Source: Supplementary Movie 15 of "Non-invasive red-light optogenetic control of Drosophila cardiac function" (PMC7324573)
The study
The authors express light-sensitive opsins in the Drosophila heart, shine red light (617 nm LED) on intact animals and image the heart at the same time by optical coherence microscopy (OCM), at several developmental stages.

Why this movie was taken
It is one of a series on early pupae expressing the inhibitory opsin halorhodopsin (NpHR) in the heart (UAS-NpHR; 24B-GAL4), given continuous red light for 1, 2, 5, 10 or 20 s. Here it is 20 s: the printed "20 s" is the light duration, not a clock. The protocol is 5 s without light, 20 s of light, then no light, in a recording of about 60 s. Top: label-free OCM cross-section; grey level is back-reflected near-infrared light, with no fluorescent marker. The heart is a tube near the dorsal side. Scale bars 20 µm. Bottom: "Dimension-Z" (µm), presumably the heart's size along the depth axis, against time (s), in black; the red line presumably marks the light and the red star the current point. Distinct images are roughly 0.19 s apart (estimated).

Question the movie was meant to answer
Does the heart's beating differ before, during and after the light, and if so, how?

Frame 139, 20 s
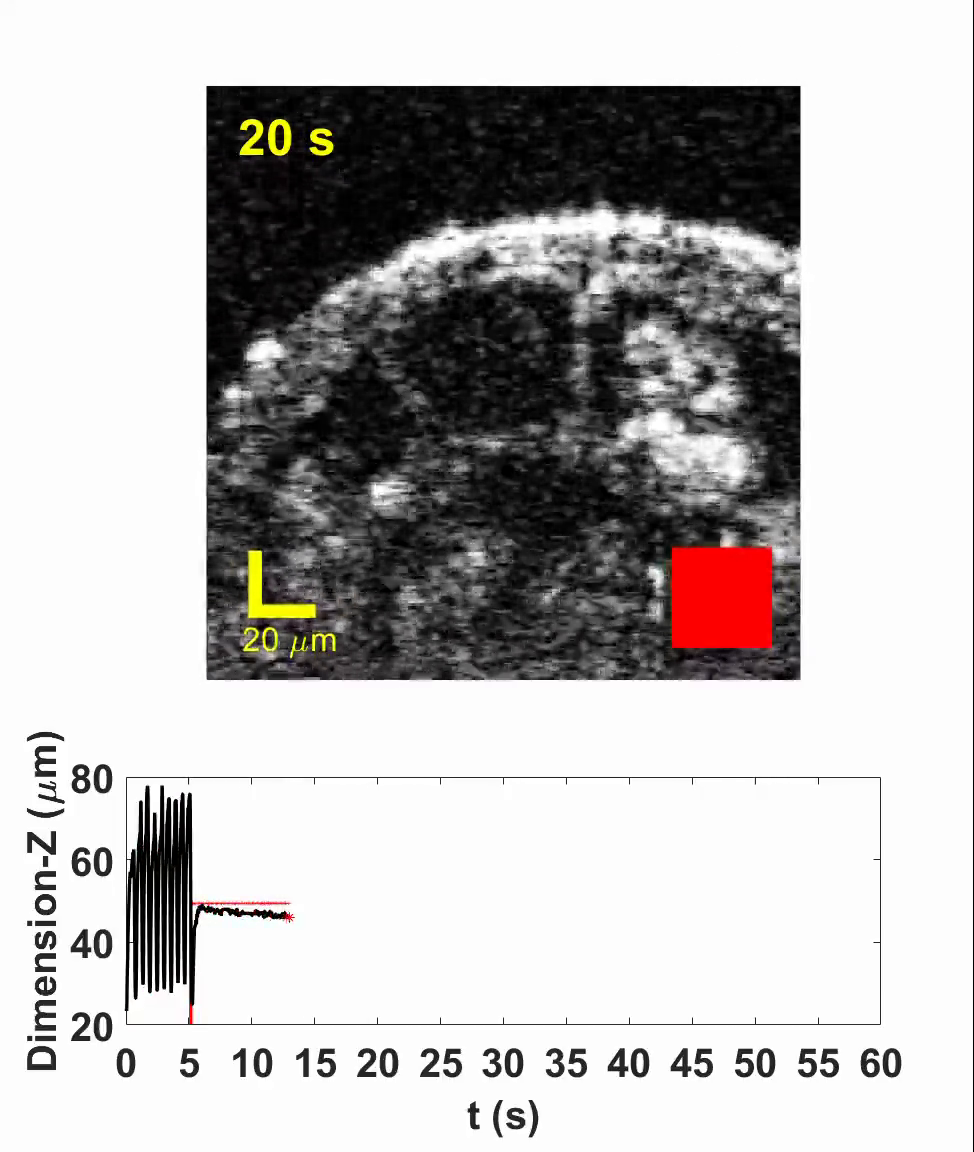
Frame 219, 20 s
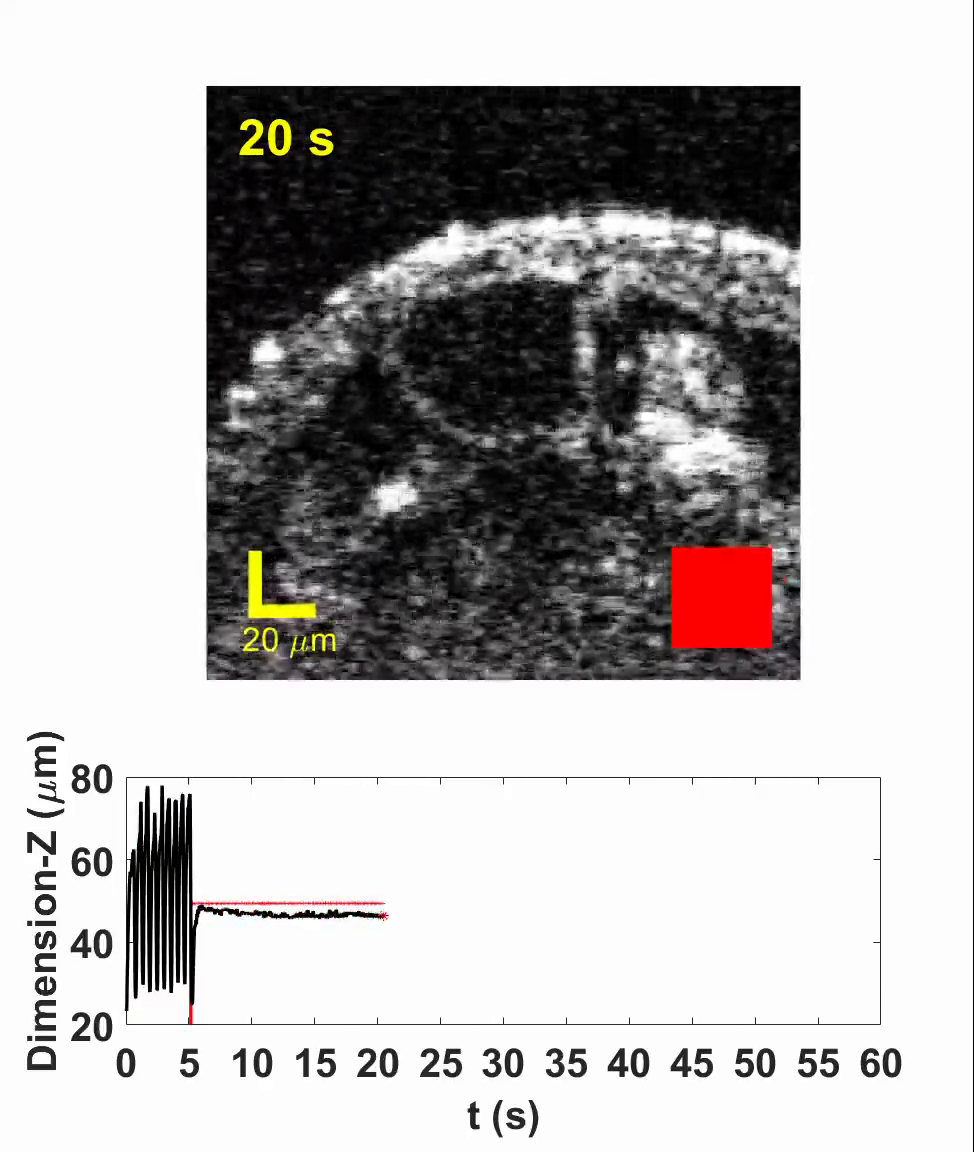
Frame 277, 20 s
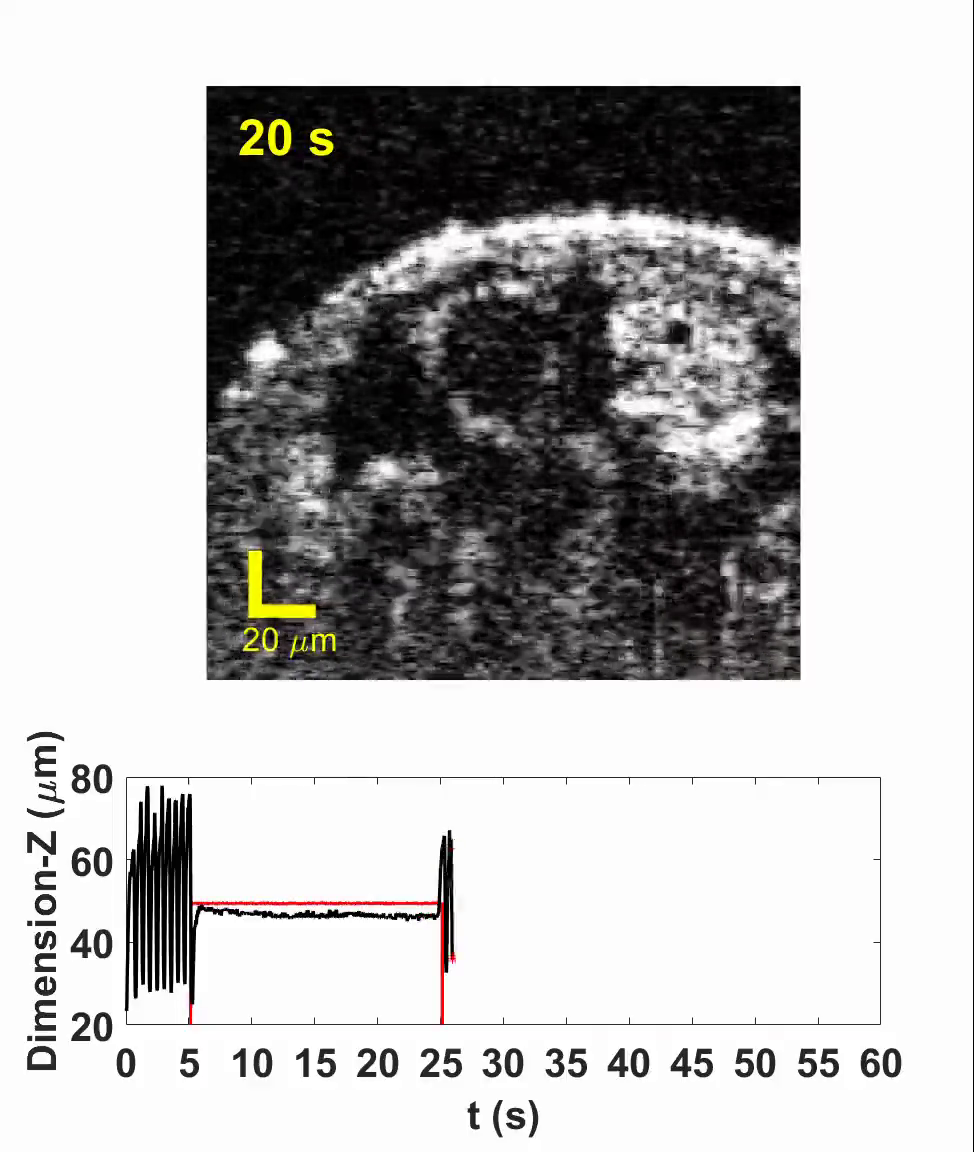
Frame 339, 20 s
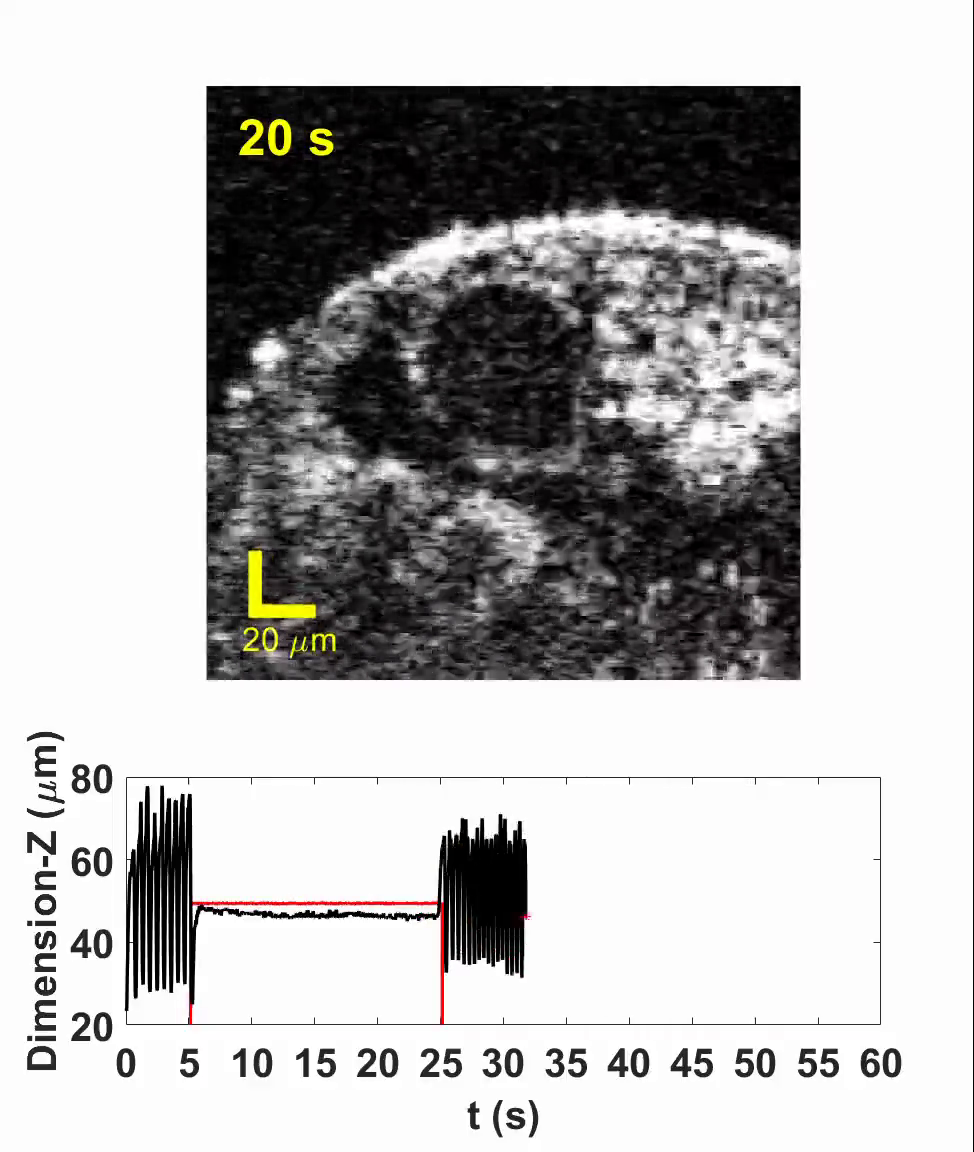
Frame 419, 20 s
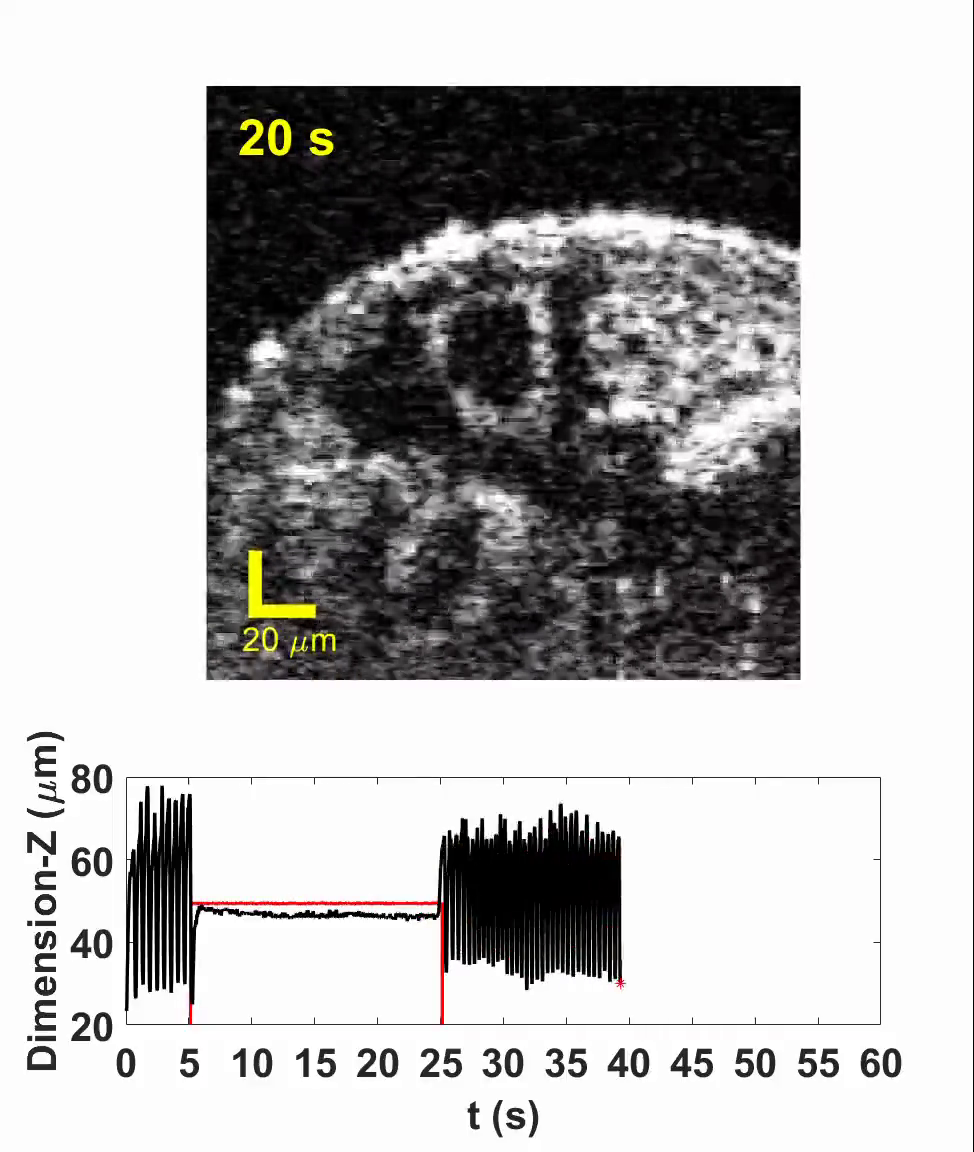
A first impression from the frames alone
The silenced heart restarts by widening, before its first contraction. Seen: Dimension-Z jumps from about 46 to 66 µm, and only then falls to about 33 µm. The rise begins slightly before the marked end of the light. A muscle tube released from inhibition would be expected to shorten first. Inference: either a segment outside the section fires first and pushes hemolymph in, which would reveal where the pacemaker recovers, or residual wall tone is released, or opsin-bearing muscles that pull on the heart act first. The early start is probably marker timing, but light-insensitive segments escaping is not excluded.

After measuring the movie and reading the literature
One silenced fly heart widens before first beat
In one fly pupa filmed four times, the heart stopped by light first opened wider and only then contracted when the light ended, but another pupa contracted first, so this is not a general rule and its cause is untested.

The tests that would show a cause (lengthwise imaging, a heart-restricted driver, the LED on the image clock) cannot be run on these files, and one measurement went against the general form of the idea. I put those first.

What is seen. In this pupa the light holds the heart at about 46 µm depth, well below its 75-78 µm diastolic peaks. At light-off the ventral wall moves about 18 µm deeper over two successive sampled images while the dorsal wall stays still and the width does not shrink (images). Then comes the first contraction. Estimated area rises by about half. The movie samples sparsely, but the paper's M-mode strips show one smooth outward slide with no earlier inward stroke after the 10 and 20 s arrests.

How often. The order is the same in 4 of 4 recordings of this one pupa. A second pupa shows a small widening of 5-6 µm before contraction at 4 of 5 light-offs. A third contracts first (0 of 1), as does the fly in Fig. 1d. So it is repeatable within one animal, not a rule.

What went against it. In the third pupa the arrested heart is shorter in depth but broader, and its area is about 95% of diastolic area in clean outlines. Depth alone therefore cannot be read as filling, and arrested hearts are not generally under-filled.

The apparent early start leads light-off by 0.43, 0.26, 0.12 and 0.02 s as light-off moves from 25 to 7 s, as a clock error of about 2% would give. Early rises are also drawn in Fig. 1e, and light duration varies with elapsed time, so real escape is not excluded.

Cause, all inferred. Either the light also slackens muscles that hold the heart open (about 40%), since 24B-GAL4 is a broad muscle driver and body wall muscle of the same cross was recorded under light; or another segment recovers first and pushes hemolymph in (about 40%). For the first, depth falls smoothly at light-on in this pupa, and a heart caught in systole reopens only to about 48 µm. One cross-section cannot separate them.

The nearest known result is that cutting alary muscles can collapse heart chambers. The source paper plots the slide in Fig. 5a but analyses only heart rate. What remains new is a description of order in one pupa, weakly in a second.

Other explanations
1. Another heart segment recovers first and pushes hemolymph into this section (about 40%). For: the rise takes 0.3-0.4 s, beat-like; contraction-first in Movie 6 could be another position along the heart. Against: needs loss of pumping to explain the fall during light; not visible in one cross-section, so not excluded.
2. Movement of the animal brings a wider part of the heart into the plane (about 10%). For: fat body shifts during and after the light. Against: the ventral wall moved 40 px by frame 267 while the dorsal wall and right lateral wall barely moved.
3. Release of residual wall tone (about 5%). Against: removing inhibition should raise tone.
4. Shape change at constant area (about 3% for this pupa): width did not fall. In Movie 6, however, the reduced arrested depth IS largely a shape change.
5. Contraction missed by sampling (about 2%): Fig. 5a M-mode shows none.
Early start: clock mismatch is preferred, but light duration varies with elapsed time in these movies and Fig. 1e also shows early rises, so true escape from inhibition is not excluded.

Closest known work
Nearest: PMC10822924 (opened by passage), alary muscle review: severing alary muscles can collapse heart chambers, suggesting a role in inflow during diastole. Same: the heart is held open from outside. Differs: no optogenetics, no restart sequence.
PMC6789470 (opened by passage): same eNpHR stock 41752 x 24B-GAL4, dissected larvae; heart rate and body wall muscle potentials; no dimension or first-beat order in the passages read.
PMC10710430 (opened by passage): same OCM with NpHR under GMR88D05-GAL4; area and rate over time; a dataset that could test a narrower driver; no widening at light-off in the passages read.
PMC7324573: source paper; plots but does not discuss it.
Left as new: only the description of the order (widen, then contract) in one pupa, weakly in a second.

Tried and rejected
Constant-area shape change in the main movie. Missed contraction. The claim that arrested hearts in general are under-filled: rejected after measuring Movie 6, where arrested area is about 95% of diastolic area in clean frames. Generality across pupae: Movie 6 and Fig. 1d contract first. Not used because they failed: star positions after light-off, right-wall tracking after restart, ventral tracking in the 2 s movie, and leaking area outlines.

